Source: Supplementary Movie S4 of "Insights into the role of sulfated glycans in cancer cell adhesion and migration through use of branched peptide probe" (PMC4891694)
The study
The authors use NT4, a four-branched peptide that binds sulfated glycosaminoglycans, to test what these sugar chains do in adhesion and migration of PANC-1 human pancreas adenocarcinoma cells.

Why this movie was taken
It belongs to the wound healing (gap closure) experiments. Cells are grown to confluence on both sides of a silicone insert; removing it leaves a cell-free strip about 500 µm wide, vertical in the frames. Unlabelled cells, transmitted light, CytoSMART Lux 10x system, one panel, no printed clock or scale bar. The file carries no description. From file order and frame number it is probably the Matrigel version, with the well covered by Matrigel and 10 µM NT4 added, but the condition is not certain (it could be an untreated control or a well without Matrigel). Matrigel series were imaged every 7.5 min for up to 42 h, the others every 10 min for 22 h; the interval here is not stated.

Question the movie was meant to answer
How do the cells bordering the gap behave over time in this condition, in shape, protrusions and movement, and what happens to the gap?

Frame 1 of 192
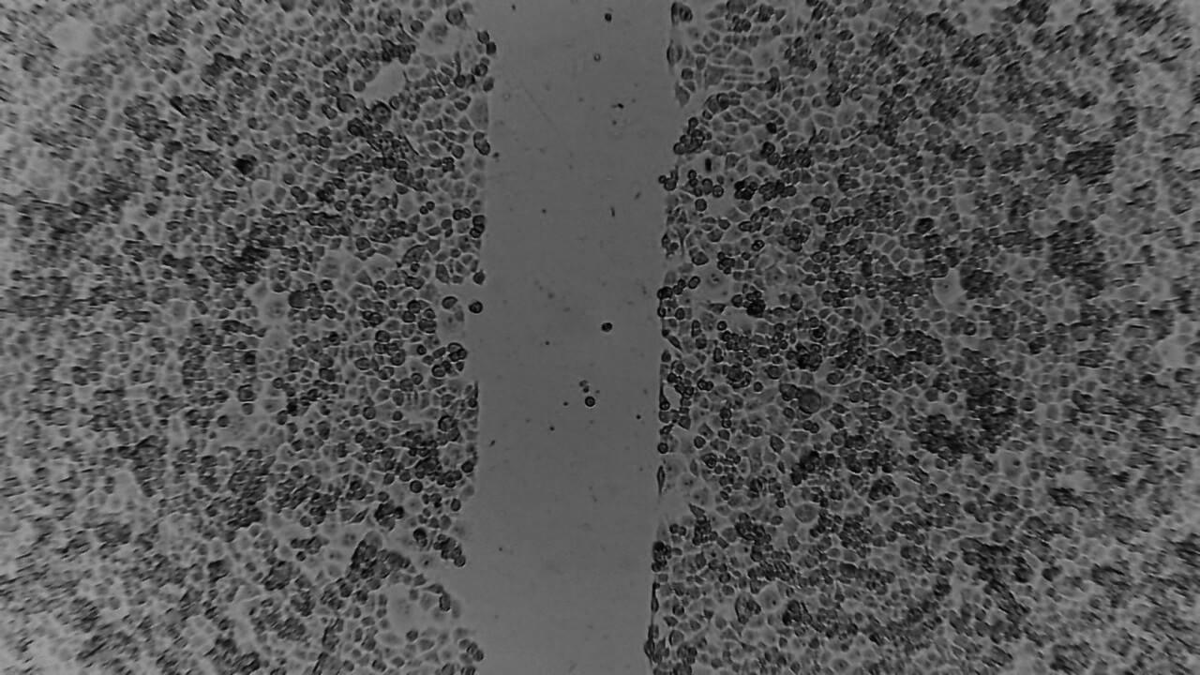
Two facing sheets of PANC-1 pancreatic carcinoma cells have just lost the barrier between them, so the border cells now have a free side. In epithelial sheets generally, such cells polarise toward open space: Rac- and Arp2/3-driven actin assembly pushes out lamellipodia, integrins grip the substrate, myosin pulls the body forward, and cell-cell junctions drag followers along. Sulfated glycosaminoglycans, mainly heparan sulfate on proteoglycans such as syndecans and glypicans, assist by binding matrix proteins and presenting growth factors. NT4 occupies these chains, so the experiment asks whether border cells can still spread and advance. If Matrigel covers this well, they would also have to move against or through a laminin-rich gel, but neither Matrigel nor NT4 can be confirmed from the image.

At this point the sheets have not visibly begun to migrate. Their borders still follow the insert's nearly straight wall, and most edge cells are compact, without broad protrusions. Behind them the cells are packed into polygons, with small holes and a few large, flat cells. Many rounded, dark cells sit singly or in clusters, probably loosely attached or piled on the layer; some may be dividing or dying. The strip holds only a few isolated round cells or fragments, so closure must come from the borders.

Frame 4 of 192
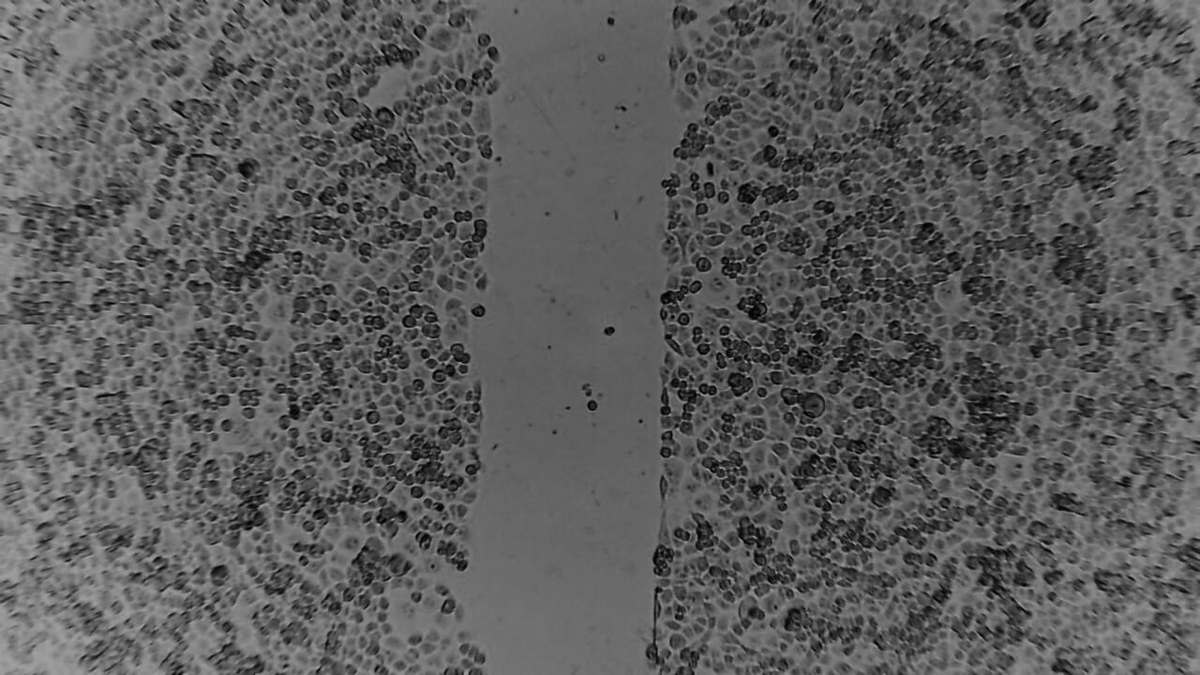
The border cells are still in the lag before migration: over three intervals, roughly 20 to 30 minutes at the stated rates, neither sheet measurably advances and the gap keeps its width. The few round cells in the strip keep their positions relative to one another and to the borders, so they are held in place, by weak attachment or possibly by a gel, and show no sign of spreading.

The only hint of a response is local. In a few places along the left border, flat, pale cell bodies are a little easier to make out between the round cells, which may be early spreading into small notches in the edge. Along the right border, some slender cells lie parallel to the old insert wall, so they have not turned toward open space. Cells generally need time to rebuild adhesions and polarise their actin after losing a neighbour or barrier, so this pause cannot yet be credited to NT4 blocking sulfated glycans.

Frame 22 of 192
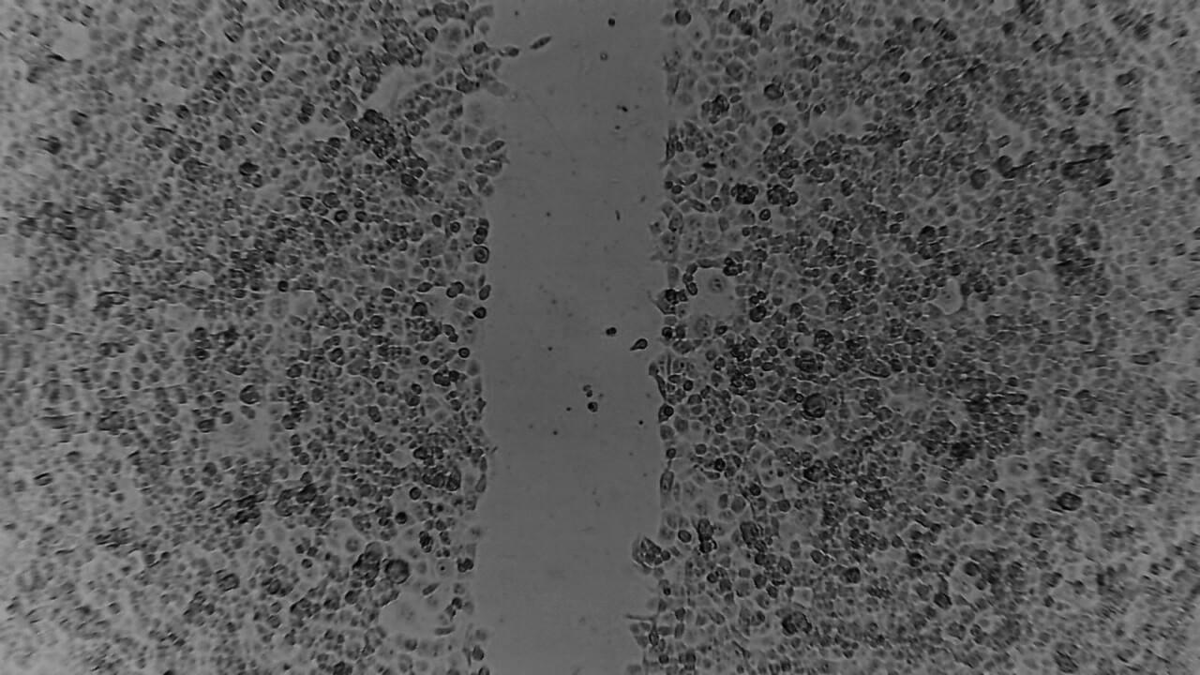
The lag has ended for a few border cells, which now escape individually while the sheets barely advance. Over about 2 to 3 hours, one cell on the upper left border pushes into the strip, stretches into a spindle and breaks free, with a rounder cell following behind it. It covers most of its distance before the last few frames, then gains little, consistent with bursts of front extension and rear release. A right-border cell near mid-height also emerges and detaches; its narrow end points into the gap.

Lower on the right, a cell clump bulges into the gap and slender cells that lay along the old wall give way to cells pointing inward, which suggests repolarisation. Such loose escape fits PANC-1, which in other gap assays migrates as individual cells and has less E- and N-cadherin at the front (PMC11750806), and could also reflect a surrounding matrix. If NT4 is present, it has not abolished protrusion or detachment. The strip's original round cells stay put, and the gap has narrowed by only about 5%.

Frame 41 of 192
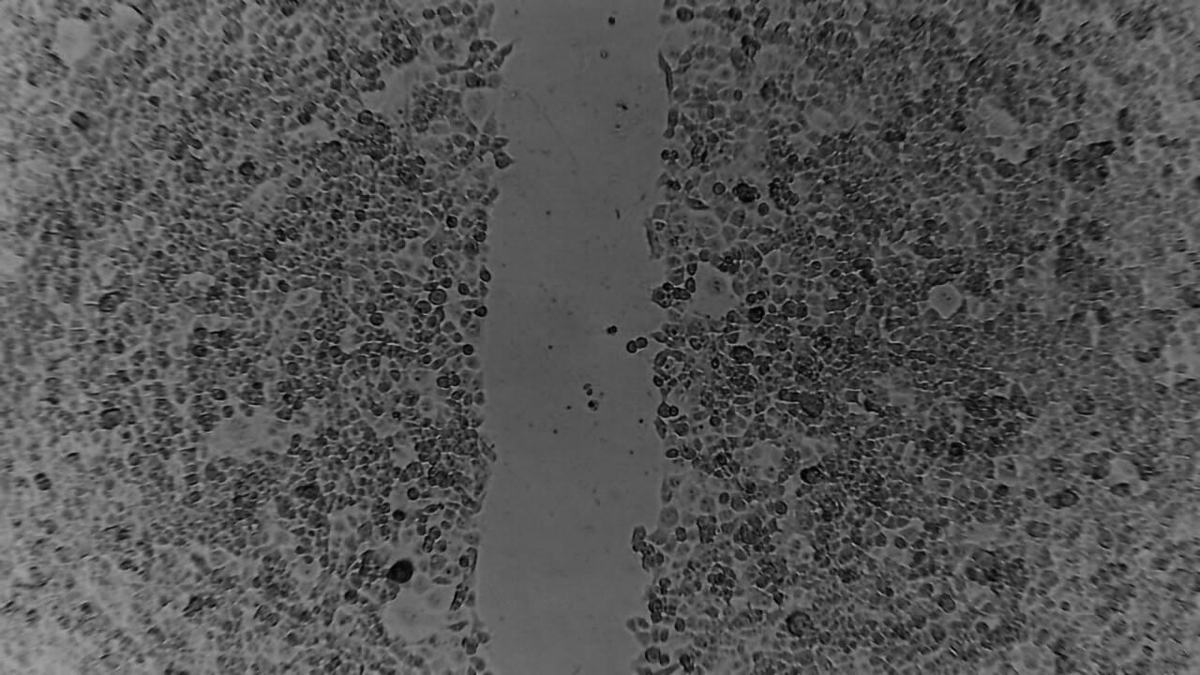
The border cells are exploring the gap without holding much ground. Over about 2.5 to 3 hours, the upper-left spindle cell gives back its early advance in two steps. First it rounds and draws back while its follower reaches out to meet it; then the joined pair shrinks back to the sheet, where a pointed cell now sits at the edge. So its escape was reversible: pull between the two cells probably outweighed their grip on the strip, and resistance from a gel could also contribute.

On the right, the detached cell near mid-height stays almost in place while a border cell comes after it. That follower stretches out as a spindle, touches the first cell, lets go of the sheet and rounds beside it. The two rounded bodies at the end are therefore two cells that met, and not a division. Elsewhere on this border, slender cells hug the old wall, so inward repolarisation remains patchy, while the lower clump loosens slightly.

Both sheets gain only a little, about 7% of the gap, which stays wide open. Slow advance would fit blocked sulfated glycans, matrix resistance or ordinary PANC-1 behaviour; without a control, these cannot be separated.

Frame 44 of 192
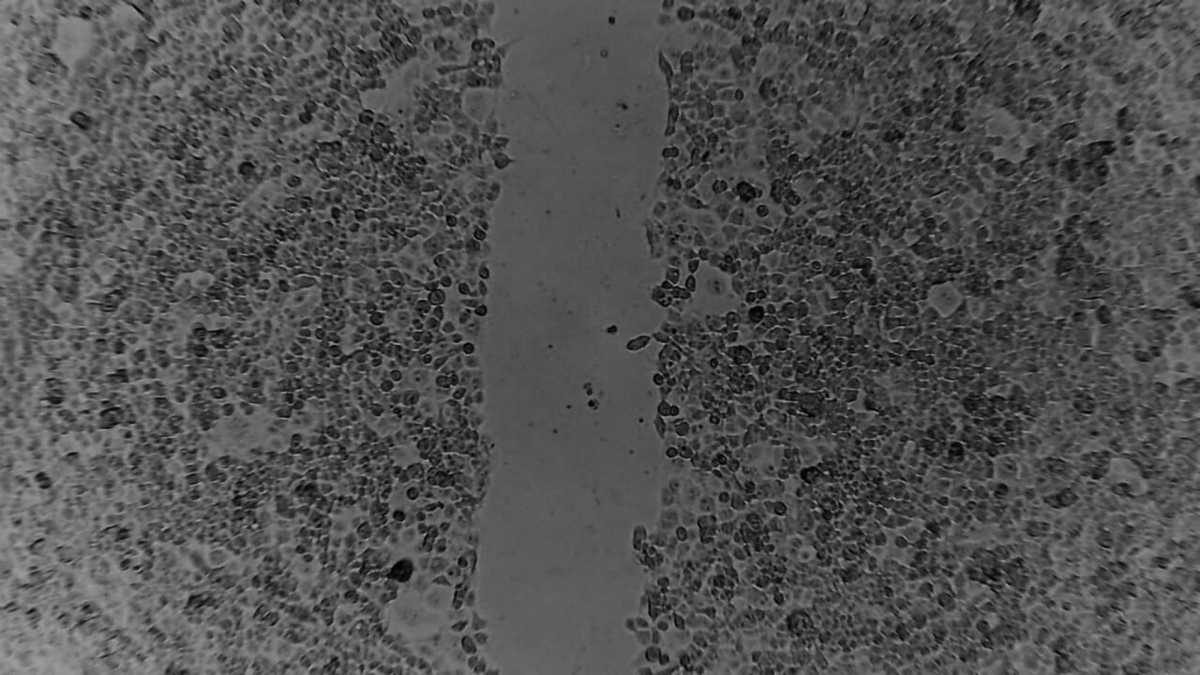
The two cells that met just off the right border, near mid-height, respread together while the sheets hold still. They begin side by side as rounded bodies, then draw closer and lengthen, and by the end share one spindle outline tapering back toward the border. Both had rounded after the follower let go of the sheet, so this probably reflects renewed adhesion and actin-driven elongation in tight contact, each cell lining up along the other. Their boundary is no longer resolved, but nothing suggests that one was lost.

The taper points toward the sheet, and the pair makes almost no headway into the gap, so reshaping is not yet productive migration. Joining a neighbour has given the first cell company but no extra speed.

Over these three intervals, roughly 20 to 30 minutes, both borders otherwise keep their positions, including the pointed cells at the upper left. The gap does not measurably narrow, and the dense layer behind shows no coordinated flow toward it.

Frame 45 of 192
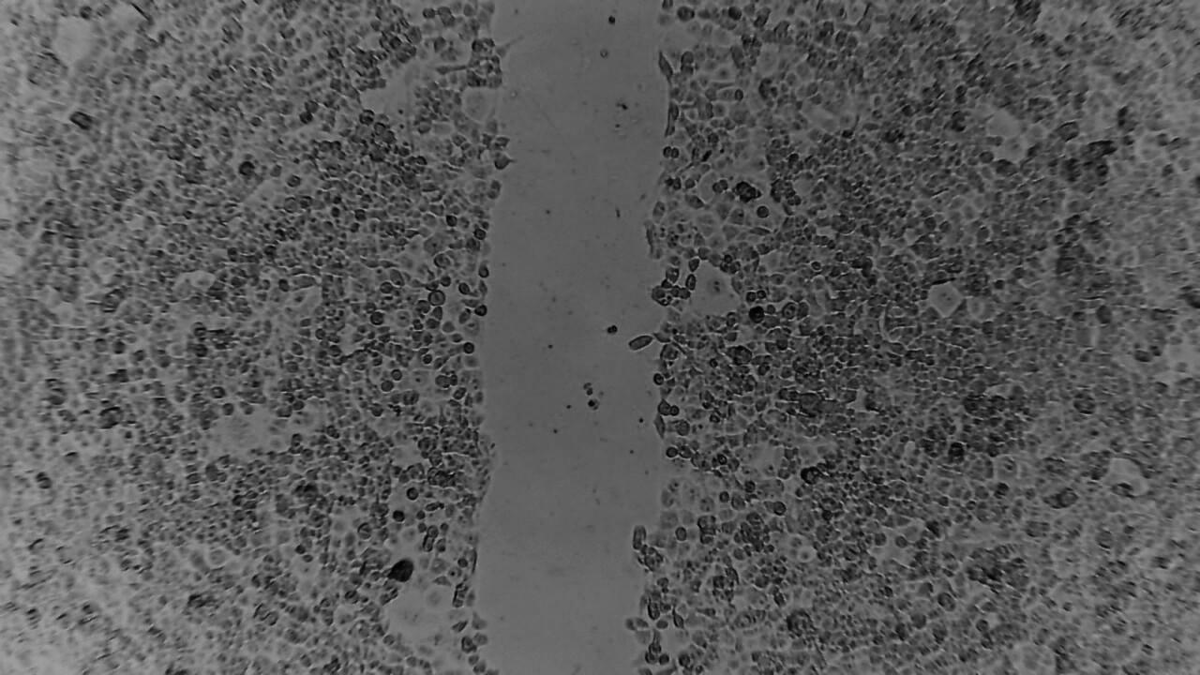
The joined cells off the right border, near mid-height, are still remodelling but not migrating. Over this single interval, about 7.5 to 10 minutes, their pointed spindle becomes a blunter, smooth oblong, and its position barely changes. The end facing the sheet loses some of its taper, while the neighbouring border cell keeps a narrow tip pointing toward it. Any contact between them may be a thin tether, but it cannot be resolved. Probably weakly anchored ends have been pulled in as cortical tension outweighed protrusion. The pair now reads as one outline, so the two bodies must lie closely along each other.

Elsewhere the border cells hold their places, including the clump lower on the right, and the gap does not narrow. Shape is thus changing faster than position, as expected if new adhesions do not last, but one interval cannot link this to NT4 or a gel.

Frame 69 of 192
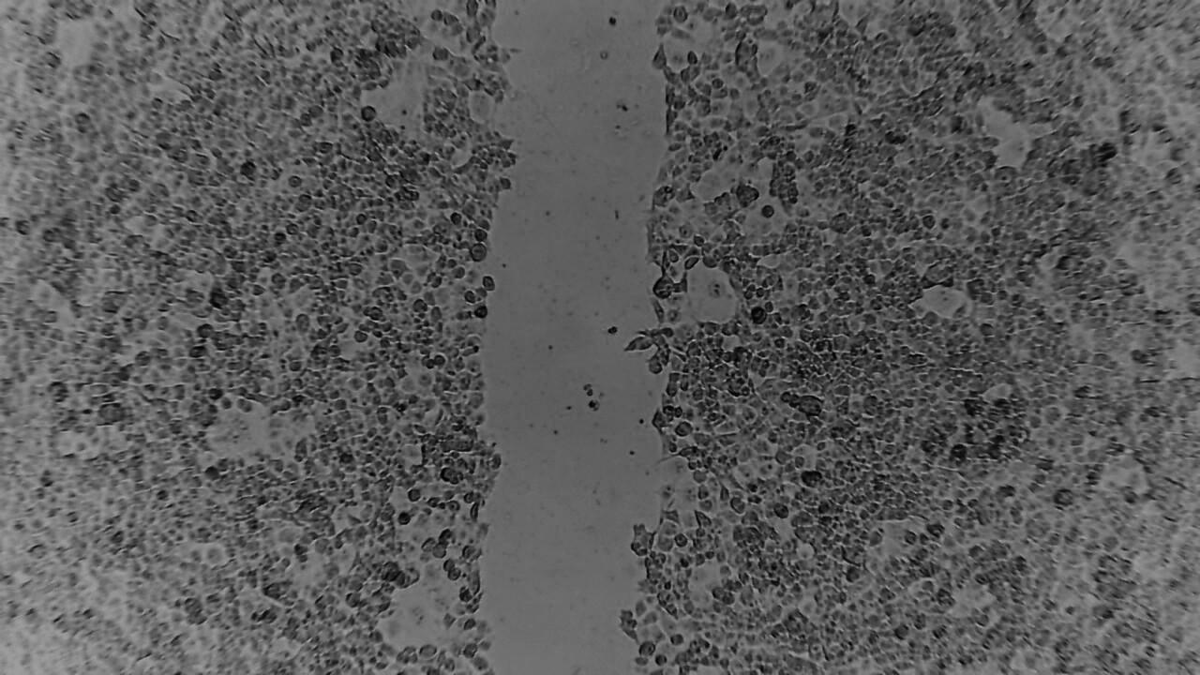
The border cells are spreading and regrouping more than they are closing the gap. Over roughly 3 to 4 hours, the spindle off the right border near mid-height, probably still the two joined cells, stays almost in place. By the end it is angular, and pointed border cells have drawn up beside it, forming a small projecting group. Neighbours caught up with it, probably re-forming contacts, although junctions cannot be seen here.

The upper left border gains roughly a cell width in places, new points project from the lower right, and the gap narrows by about 7%. Parts of the right edge become smoother and paler, consistent with cells flattening as adhesions strengthen. The large dark clump behind the lower left border also breaks up, perhaps by respreading or by loss of loosely held cells.

Behind the projecting group, a very flat cell with a visible nucleus widens its pale area, so spreading also happens inside the sheet. The crowded layer rearranges locally, but shows no sustained drift toward the gap. Advance therefore remains an edge activity without visible collective flow, and whether NT4 or a gel limits it remains unresolved.

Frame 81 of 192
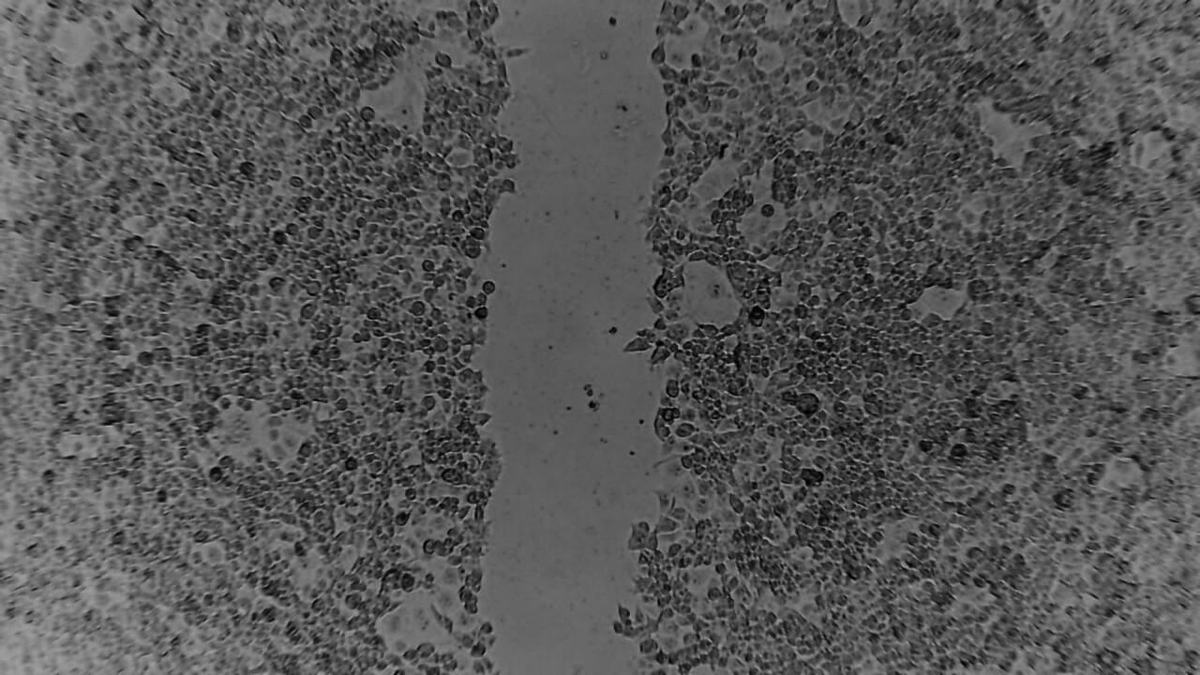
The border cells keep remodelling their shape and contacts, and one is beginning to leave. Over 12 intervals, about 1.5 to 2 hours, a thin point near the top of the left border lengthens, and by the end its cell is a spindle lying mostly outside the edge, still joined at the rear.

The projecting group off the right border near mid-height holds its position. Its foremost cell stays a spindle and its followers become more angular, without a new leader pulling them onward. This suggests that they grip the substrate or each other, but do not sustain the cycle of front adhesion and rear release needed for travel. Farther down the left border, a pale, flattened edge bulges slightly into the strip, probably local lamellipodial spreading. The lower right clump also looks flatter.

Behind the left border, darker oval bodies become clearer in a pale patch. They may be neighbours spreading into it or nuclei of flat cells; focus could contribute. The patch stays in place, so local rearrangement still does not feed collective flow toward the gap.

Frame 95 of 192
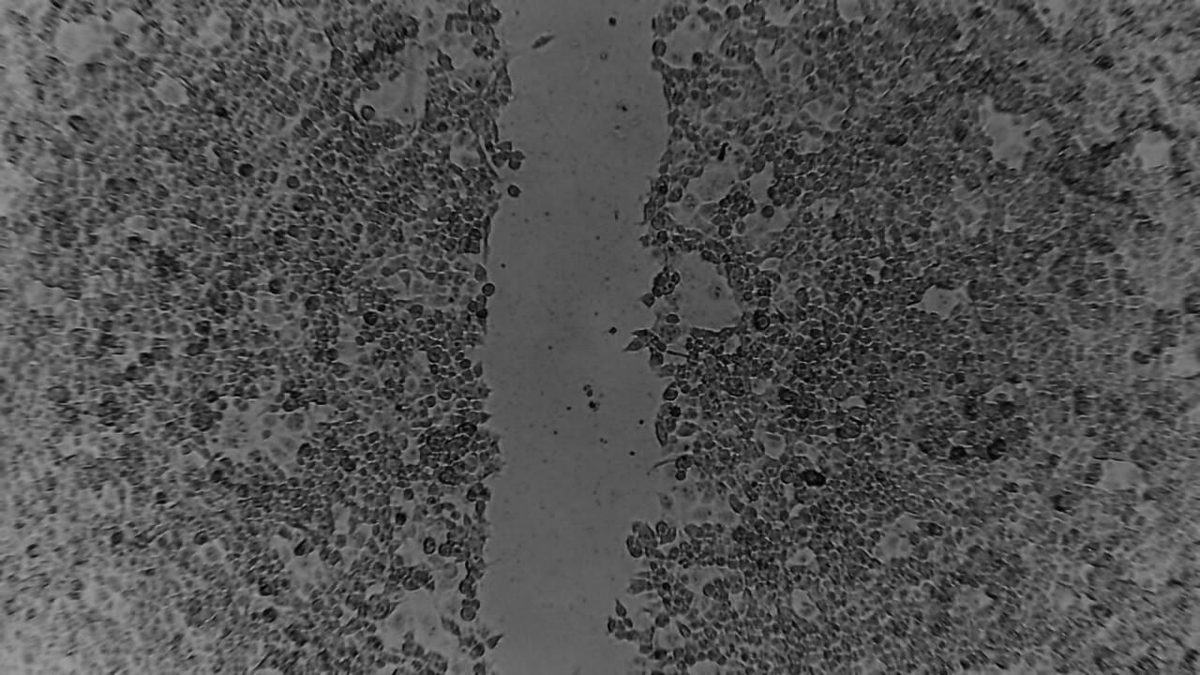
A border cell at the upper left now makes a second escape, this time a clean one. The thin point noted there leaves the sheet as a spindle and moves inward, mostly in the first half of this interval of about 2 hours, then slows, with a narrow tail toward the border. Its front probably gained enough grip for myosin to pull the rear free. Whether it holds this ground, unlike the earlier escapee, is not yet clear.

Farther down the left border, a dark cell ends up round and separate just off the sheet, while the edge behind it becomes smoother. It has probably lost its neighbours or its spread adhesions; division or death could also cause rounding. The flattened bulge below mid-height is less distinct, so that spreading was not sustained.

On the right, the projecting group stays in place, though fine points appear along the border. The oval bodies behind the left edge persist in their pale patch, favouring real cells or nuclei over a focus effect. The gap remains wide, crossed by neither sheet.

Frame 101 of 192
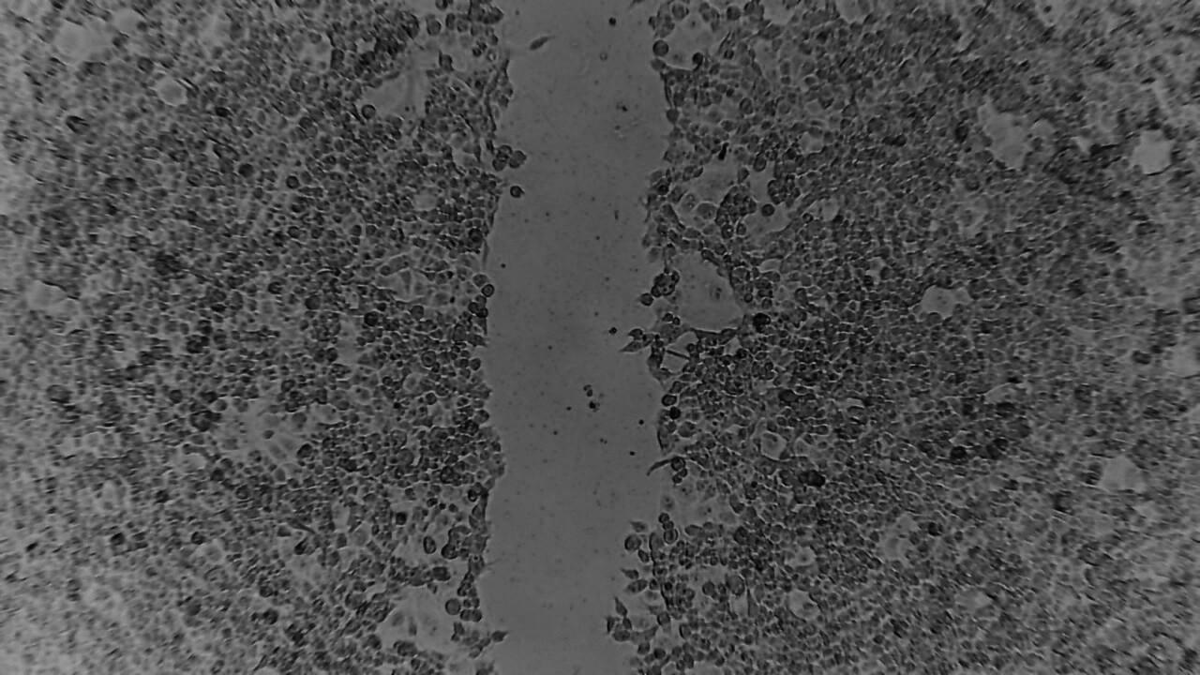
The border cells stay in a hold-and-reshape state: over six intervals, about 45 to 60 minutes, neither sheet advances measurably. The second escapee at the upper left keeps nearly all the ground it gained, though it looks slightly shorter and more compact. It has therefore not retreated like the first one, but its forward burst has stalled, probably because new front adhesions no longer outpace tension in the cell body.

On the lower right border, a thin process thickens into a curved, dark spindle still rooted at the edge, which suggests that cell body is following its protrusion. Just below, the rounded clump becomes looser, with fewer tightly packed cells at its front, consistent with spreading or weakened cell-cell contact.

The round cell off the left edge stays round and in place, with no respreading or clear sign of division. The pale patch farther back also keeps its position, so the layer still feeds no collective flow into the gap.

